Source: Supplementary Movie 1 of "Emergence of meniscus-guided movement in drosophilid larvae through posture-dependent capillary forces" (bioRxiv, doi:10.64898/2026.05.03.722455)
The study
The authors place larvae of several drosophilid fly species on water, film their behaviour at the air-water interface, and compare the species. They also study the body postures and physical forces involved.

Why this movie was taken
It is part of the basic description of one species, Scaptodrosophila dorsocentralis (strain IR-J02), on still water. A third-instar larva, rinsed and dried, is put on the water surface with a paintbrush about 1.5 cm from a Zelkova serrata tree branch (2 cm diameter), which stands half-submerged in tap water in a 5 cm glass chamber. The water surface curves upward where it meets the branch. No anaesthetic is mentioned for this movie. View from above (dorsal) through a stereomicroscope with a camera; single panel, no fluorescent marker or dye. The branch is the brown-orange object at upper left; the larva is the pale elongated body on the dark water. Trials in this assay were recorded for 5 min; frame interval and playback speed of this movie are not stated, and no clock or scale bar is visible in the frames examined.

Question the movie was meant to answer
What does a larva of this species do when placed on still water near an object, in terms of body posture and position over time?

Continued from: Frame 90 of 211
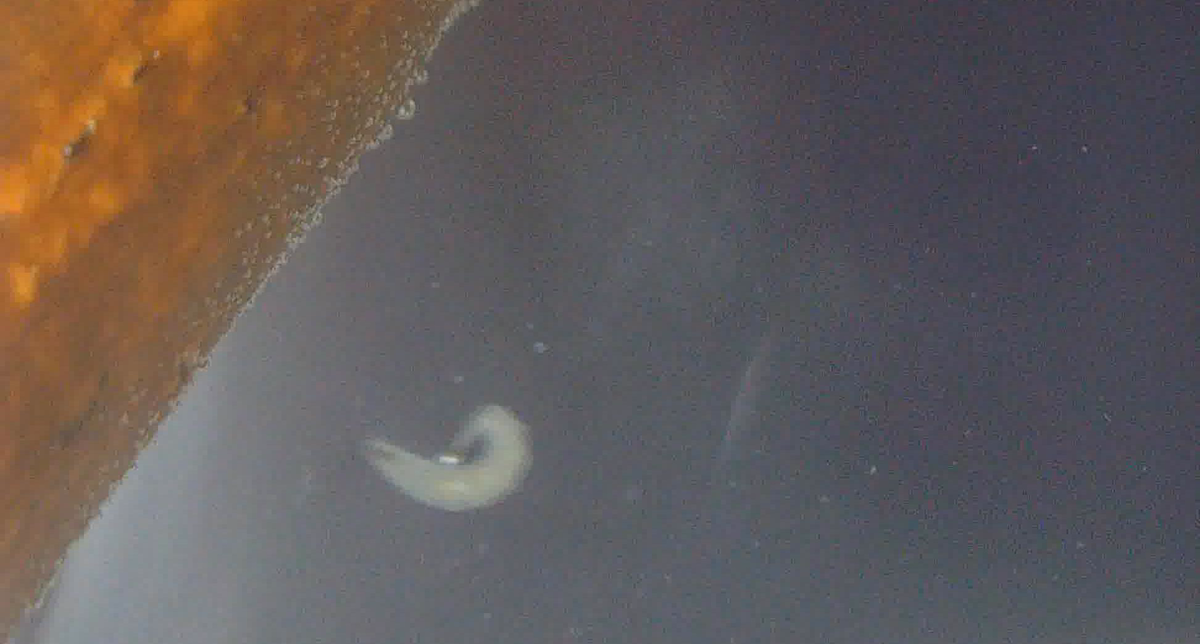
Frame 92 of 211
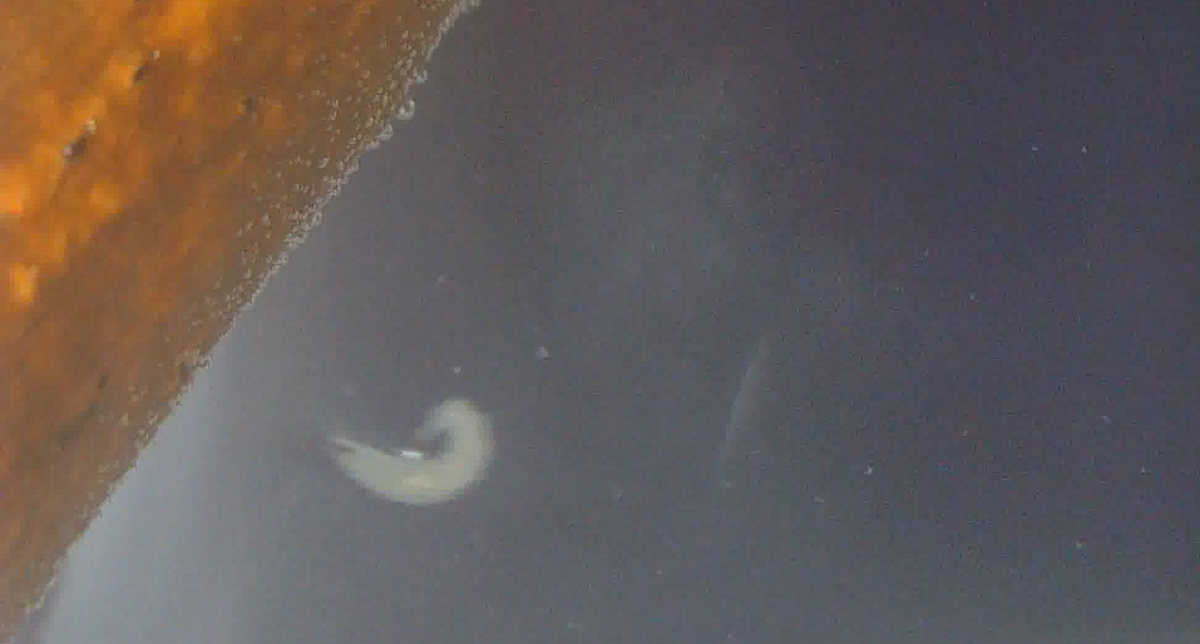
The pull on the larva keeps growing as it nears the branch. It glides head first by about a quarter of its curled width in only two frames. Head, tail bead and rounded bend advance by nearly the same amount, so the body wall holds the C almost rigidly and supplies no visible stroke. A held shape that speeds up toward the wet bark still fits capillary attraction best, though the vertical shape of body and meniscus remains unseen.

The water again behaves as if pushed past by a moving body: the nearest speck behind follows for only about a third of the distance, while one on the open side of the C slips slightly backward and another edges aside.

The dark mouthparts remain visible between the lobes at the head tip, which look parted at the end, but blur makes this uncertain. The bead becomes thinner and longer, perhaps only because its reflection changes as the larva tilts on sloping water.

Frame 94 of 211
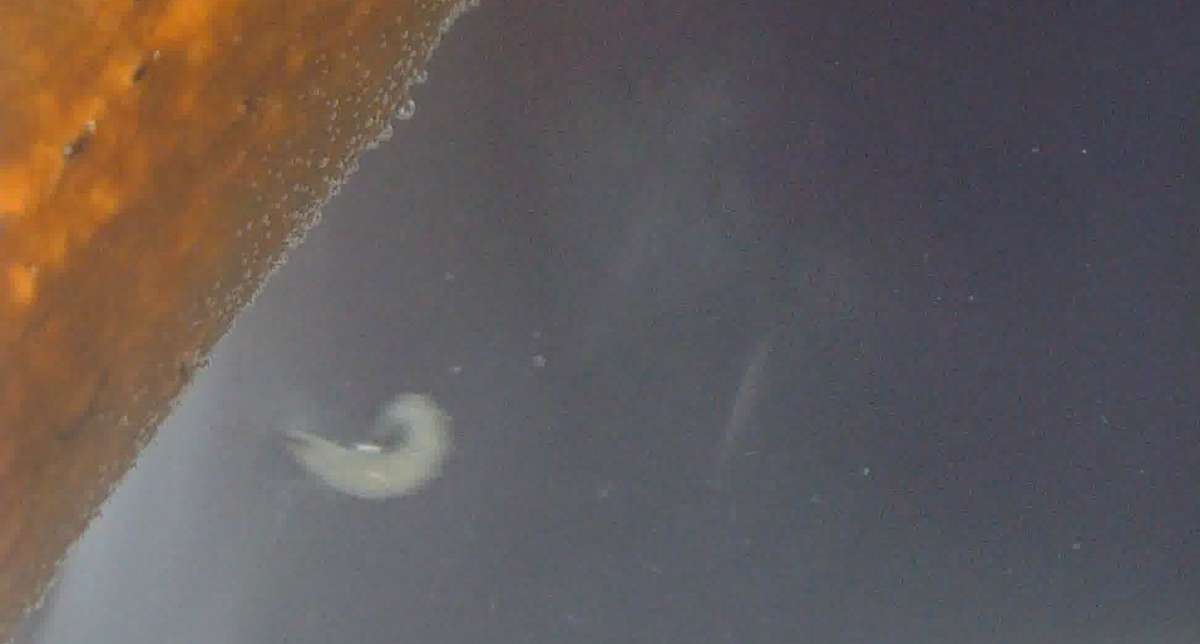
The larva is still being drawn head first toward the branch, and the pull keeps strengthening. It covers just over a quarter of its curled width in two frames, slightly more than in the two before, and its head is now only about two-thirds of that width from the nearest bark. The tail stays across the C with its bead and no stroke appears. The head gains very slightly on the rounded bend, but too little to separate stretching from blur.

The water moves around the body: one speck beside the path slips backward, another behind the bend moves sideways toward the larva's wake, and a trailing one follows for less than a third of the distance. This again argues against a carrying current.

The head-tip lobes seem to stay parted around the dark mouthparts. A faint haze appears beside the head, possibly light reflected from water it is deforming, but it is too weak to establish a local meniscus.

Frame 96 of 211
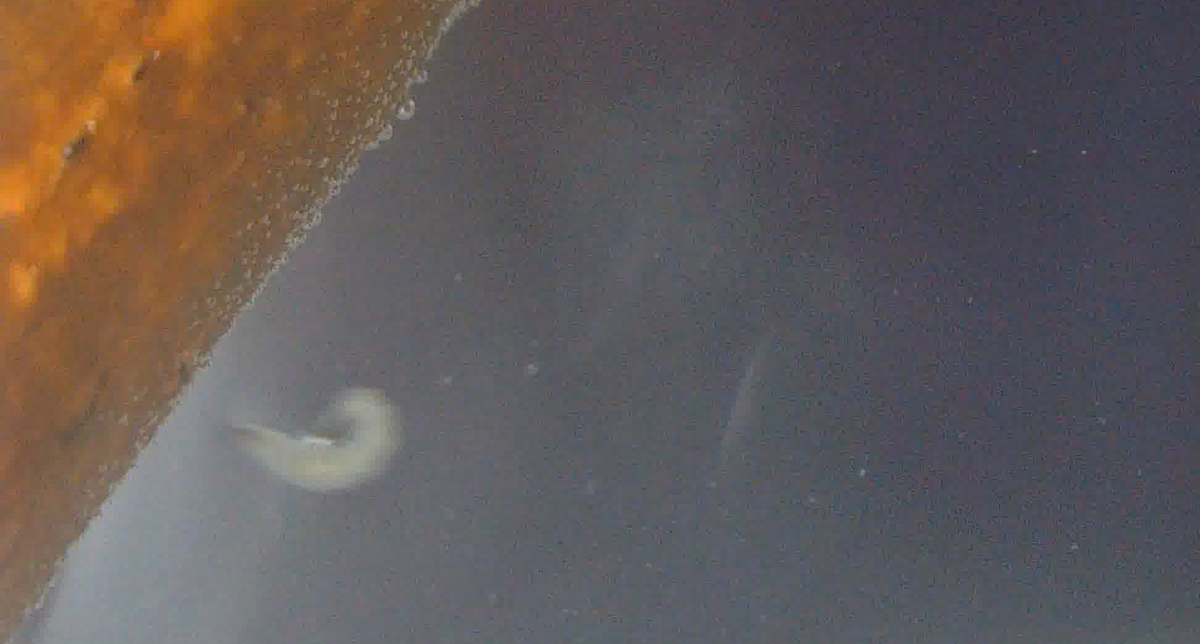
The pull on the larva is still strengthening close to the bark. It glides head first by about three-tenths of its curled width in two frames, up from just over a quarter, leaving its head only a little over a third of that width from the nearest bark. The second step is a little longer than the first. The C and the tail stretched across it with its bead persist without a stroke, so the muscles need only hold the posture.

Water closes in behind the body: two specks behind the bend move obliquely into its wake, a trailing one follows for about a quarter of the distance, and one beside the path slips backward. That still fits capillary attraction better than a carrying current.

The head looks drawn out around its dark mouthparts, but blur along the path could cause this. The faint haze travels with it, making local water deformation slightly more plausible.

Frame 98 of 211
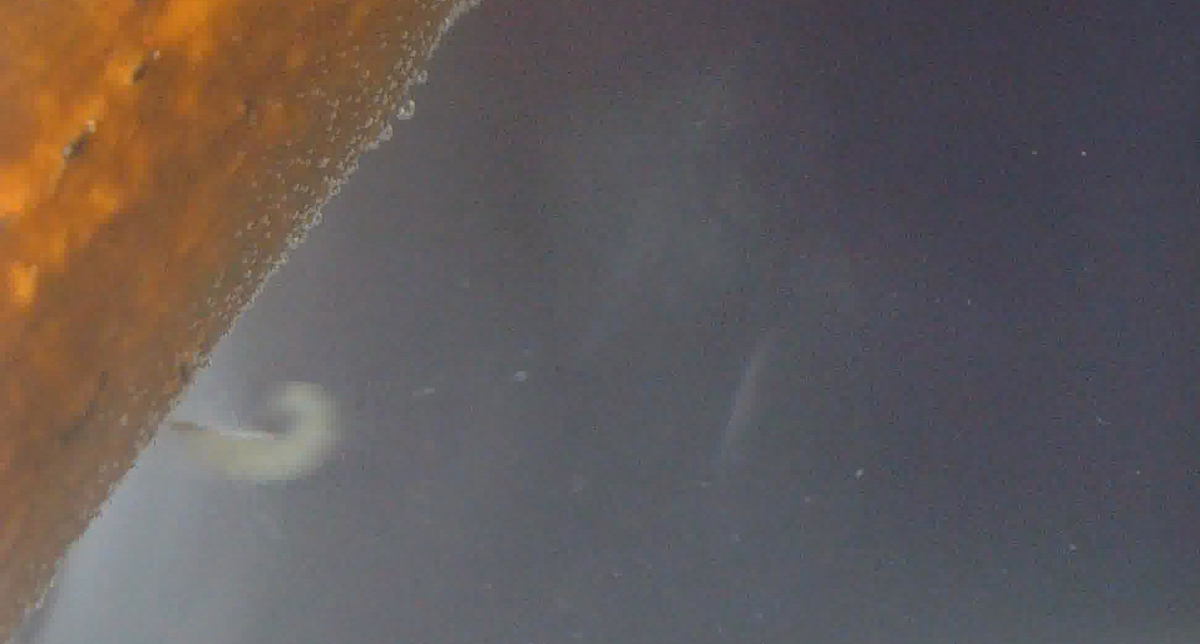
The larva has been drawn across the last gap, and the tip of its head now reaches the bark at the waterline. It covers about a third of its curled width in two frames, up from three-tenths, and the second step is probably slightly the longer. Speed therefore still rises right up to the wet edge, where the meniscus should be steepest, as expected for capillary attraction. Contact is likely, but blur and the top view cannot show whether the mouth hooks grip, the head sticks, or it only overlaps the edge.

The C persists without a stroke, and head and bend advance nearly together, so the muscles still appear to hold the posture. The nearest trailing speck follows for less than half the distance, a farther one for about a fifth, and one beside the path slips backward, again opposing a carrying current.

The bead thins into a faint line along the flank. With the body now on sloping water, tilt changing its reflection is a likely cause.

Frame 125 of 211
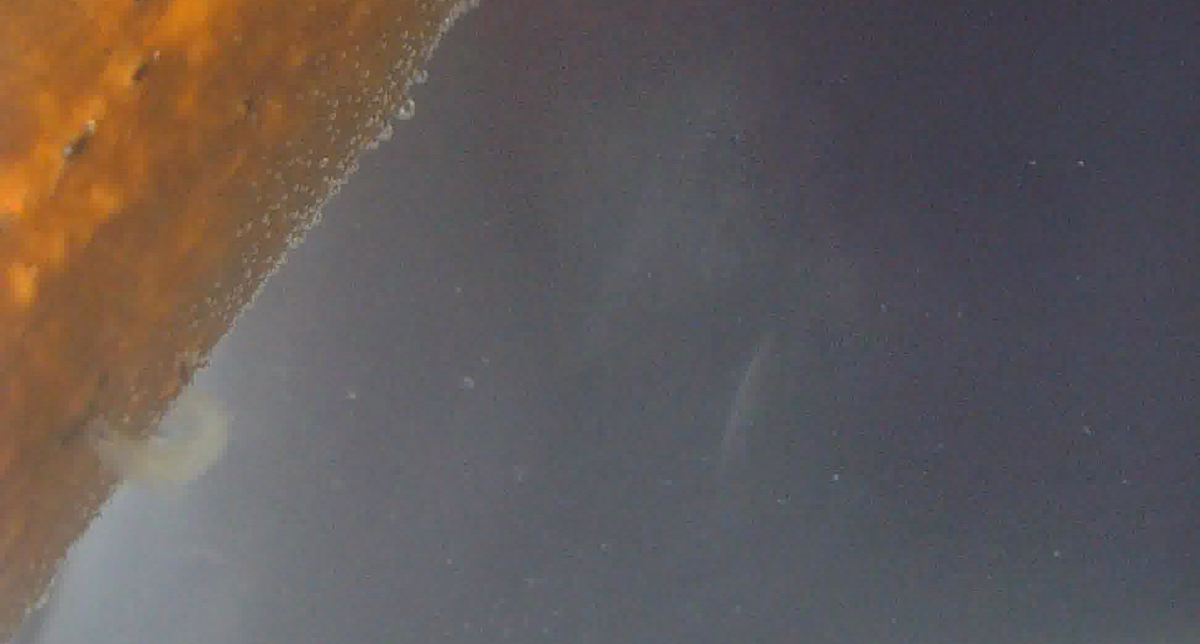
The branch has now stopped the larva, ending the passive transport with its head on the bark. The glide is fastest in its last moments, then drops to almost nothing within about four frames, after the rounded bend has advanced by just over half a curled width. The head tip stays almost fixed afterwards, with its dark mouthparts still visible, so it is held by capillary adhesion, by resting on the bark, or by a mouth-hook grip I cannot resolve.

The rear of the C does not rest. It rocks along the bark margin and back, about twice in twenty frames, through roughly a seventh of a curled width, and the swings do not die away. Undamped rocking about a fixed head suggests weak body-wall bending rather than a body simply settling on the meniscus. The C remains closed enough that no crawling wave is recognisable.

Trailing specks coast toward the bark after the larva stops and then slow, as a fading wake would. This further weakens a steady current as the carrier.

The tail bead can no longer be seen. The resting body is softer than the bark edge, so it may sit at a different height, but climbing is unproven.

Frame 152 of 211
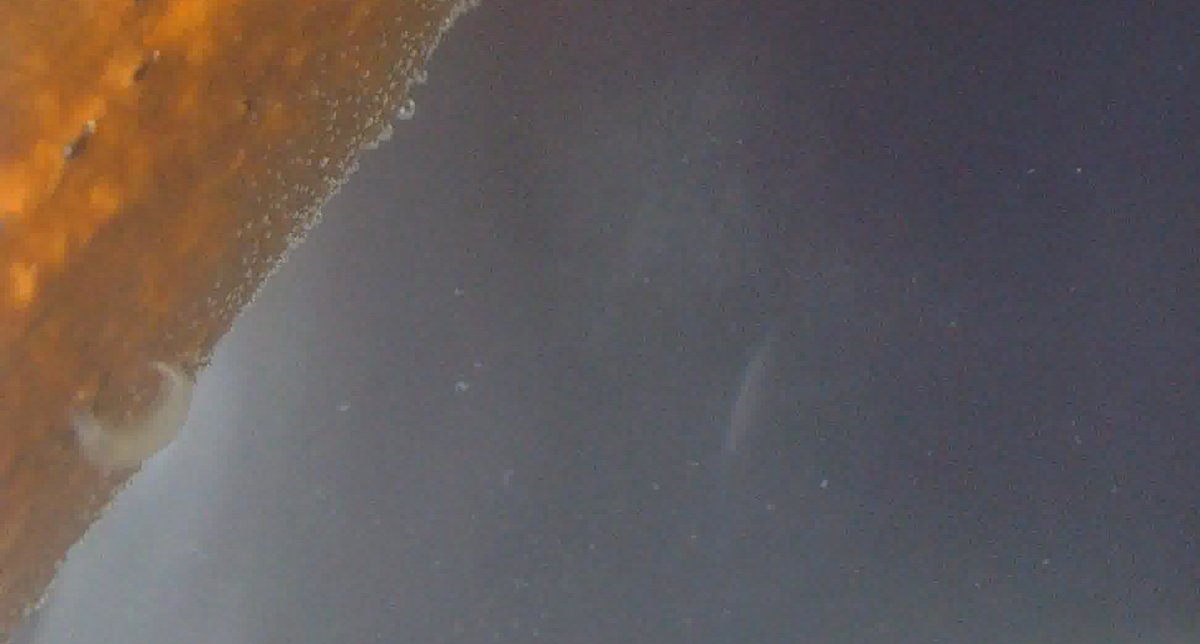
The larva is giving up its held C and beginning to move its rear actively, now that its head is on the bark. The rounded bend swings briefly away from the bark and back once more, then is brought inward by about a quarter of a curled width, until nearly the whole body lies over the bark margin. The head shifts much less, so it acts as a rough pivot. Capillary pull could bring the bend in, but body-wall contraction may help.

The clearest change comes late: the slender tail separates from the flank, shows as a thin hooked stalk, then swings outward as the C opens. Relaxation of the inner-side muscles would let the body open, carrying the tail with it. If the tail tip had been fixed to the water surface, this is also the moment that attachment shifts or lets go, though the view cannot show it. No crawling wave is visible.

The body outline sharpens, perhaps from a change in height, but whether the larva has left the water film remains unclear.

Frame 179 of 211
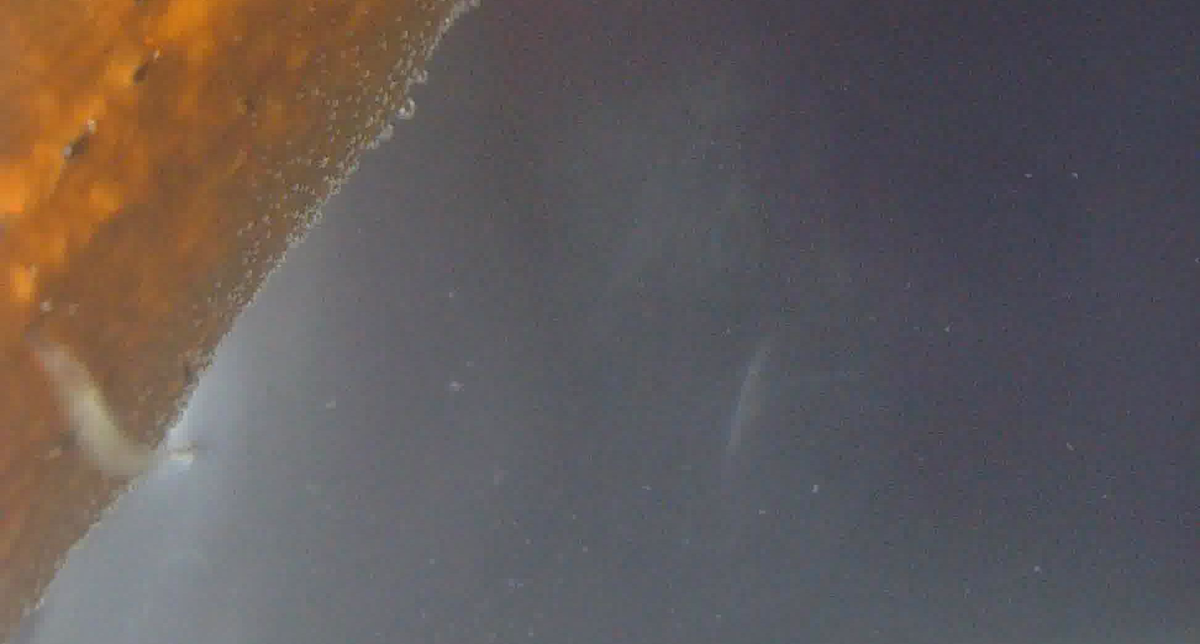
The larva is uncurling across the waterline and reaching onto the bark head first, so its own muscles now drive most of the movement. First the slender tail straightens and swings out over the water while the C opens to an L. Then the head extends away from the water, gaining roughly two-fifths of a body length overall, fastest late on. The midbody shifts far less, so much of that gain is straightening: inner-flank muscles relax and fluid pressure helps extend the segments. No clear crawling wave shows, but the tail draws back toward the waterline late, which could begin a forward pull.

The tail shows as a thin stalk with a dark tip beside a bright reflection in the angle between body and bark, probably where it deforms the meniscus. The spiracle-bearing tip therefore probably stays on the water surface while the front of the animal is already over bark. Small glints move ahead of the head, perhaps on a water film, so the larva may not yet be out of the water.

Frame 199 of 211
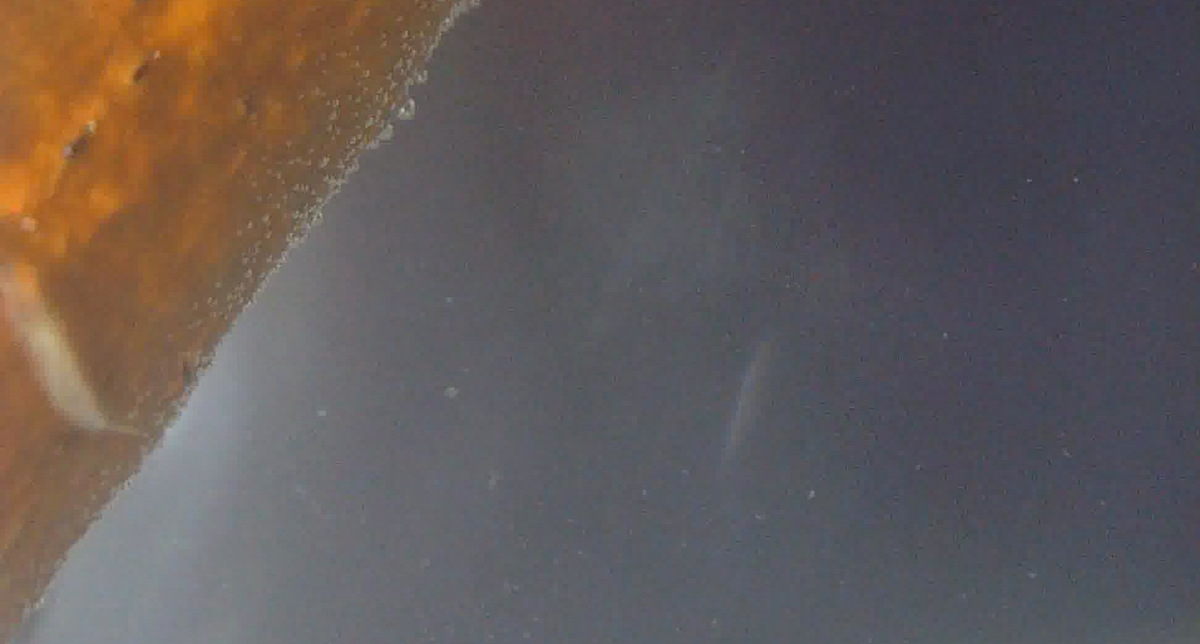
The larva is now crawling out onto the bark head first, so self-generated movement has replaced the passive glide. Its head first draws back slightly as the body shortens, then advances in steps with a pause between them, gaining roughly a third of a body length and reaching the edge of the view. The rear is pulled in almost as far, and the thin tail leaves the open water for the bark margin. Because both ends now advance, this is more than uncurling. Cycles of muscle contraction and mouth-hook grip would explain it, though I cannot resolve hooks or a full wave.

The tail trails as a slender stalk until the end, so the posterior spiracles are the last part to leave the water. The bright meniscus distortion at its tip fades as it withdraws, which fits the tip letting go of the surface, although a water film may still cover the bark.

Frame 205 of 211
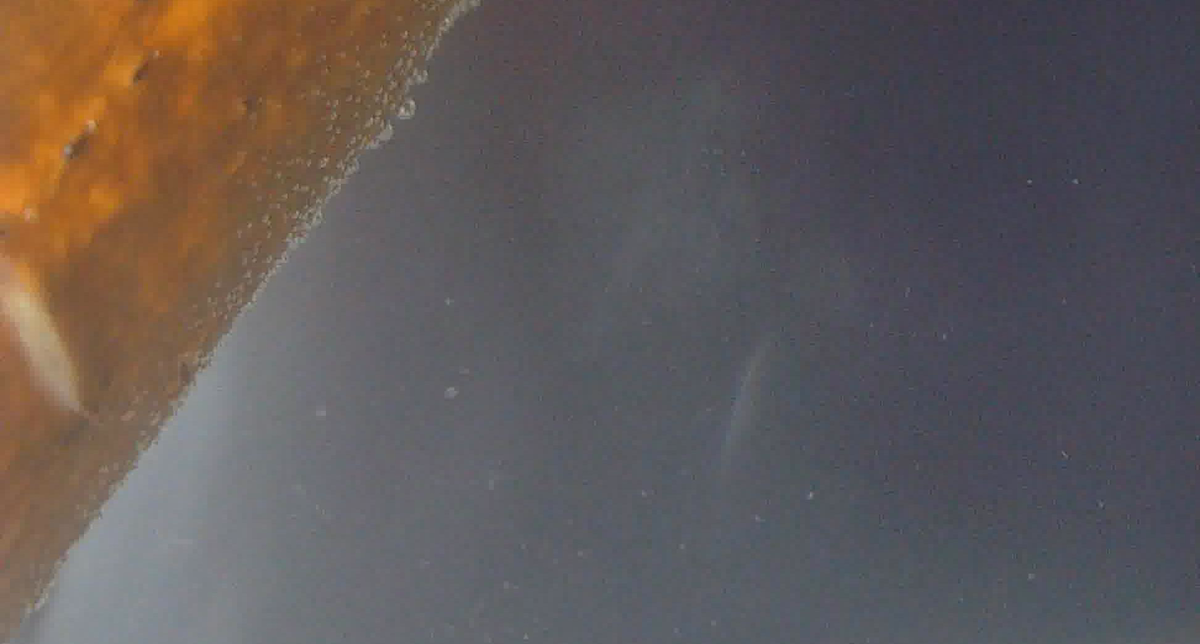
The larva is drawing its rear fully onto the bark, so crawling continues, and its tail is now clear of the open-water edge. The thin tail tip retreats throughout, faster in the second half, by roughly a quarter of the visible body length. The broad part of the rear advances only about half as far, so the slender tail section shortens to a stub as well as being carried along. Contraction or telescoping of the last segments would do this. In *Drosophila* larvae, the tail is drawn forward as the last segment contracts at the start of each stride, and the wave then runs headward [PMC9199175].

The head is outside the view, so I cannot see its grip or a complete wave.

The slender tip also fades as it withdraws, so part of its apparent shortening could be a thin water film detaching or the tip tilting. The surface under the larva may still be wet, although the animal no longer depends on floating.

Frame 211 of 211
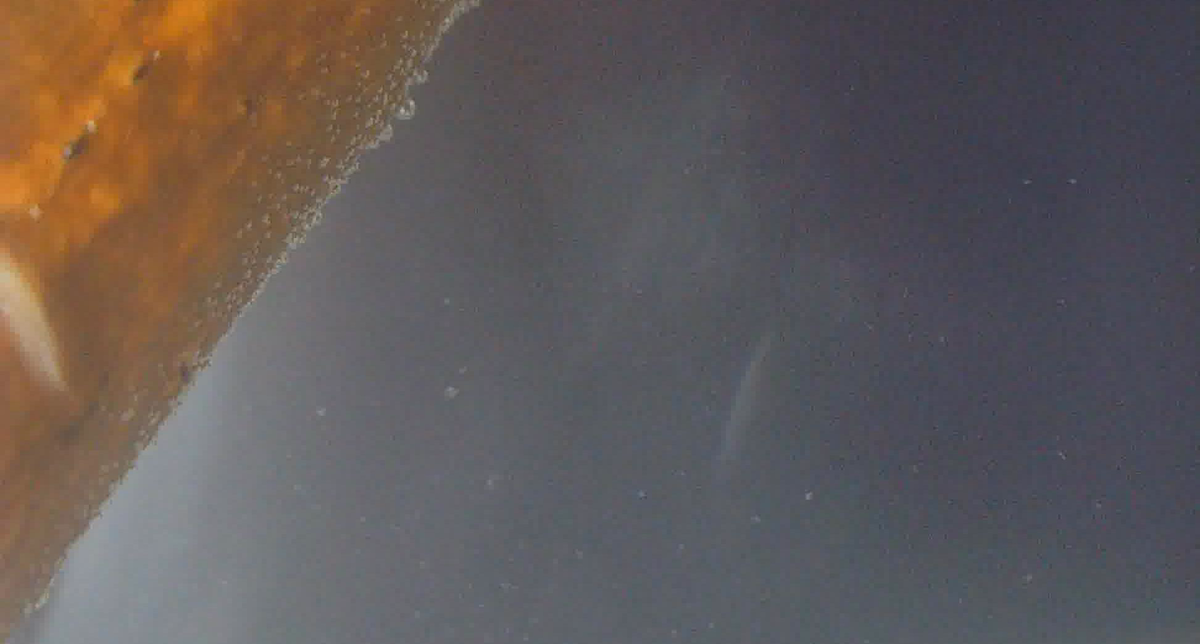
The larva continues onto the bark in a stop-and-go crawl. The tail tip barely moves for several frames, then is drawn forward at the very end by roughly a tenth of the visible body length. A pause followed by a pull of the rear fits the start of another contraction cycle, with the tail segments released and brought forward. The head is out of view, so I cannot confirm its grip or a complete wave. A brief glint crosses the flank midway, probably because wet cuticle changes angle.

Overall, the movie shows a larva that turns its head toward the branch, holds a C on still water with its slender tail stretched across it, accelerates head first toward the branch without strokes, then uncurls and crawls away. Capillary attraction remains the best explanation for the glide, but this view shows neither the meniscus profile nor the vertical body curvature needed to prove it.

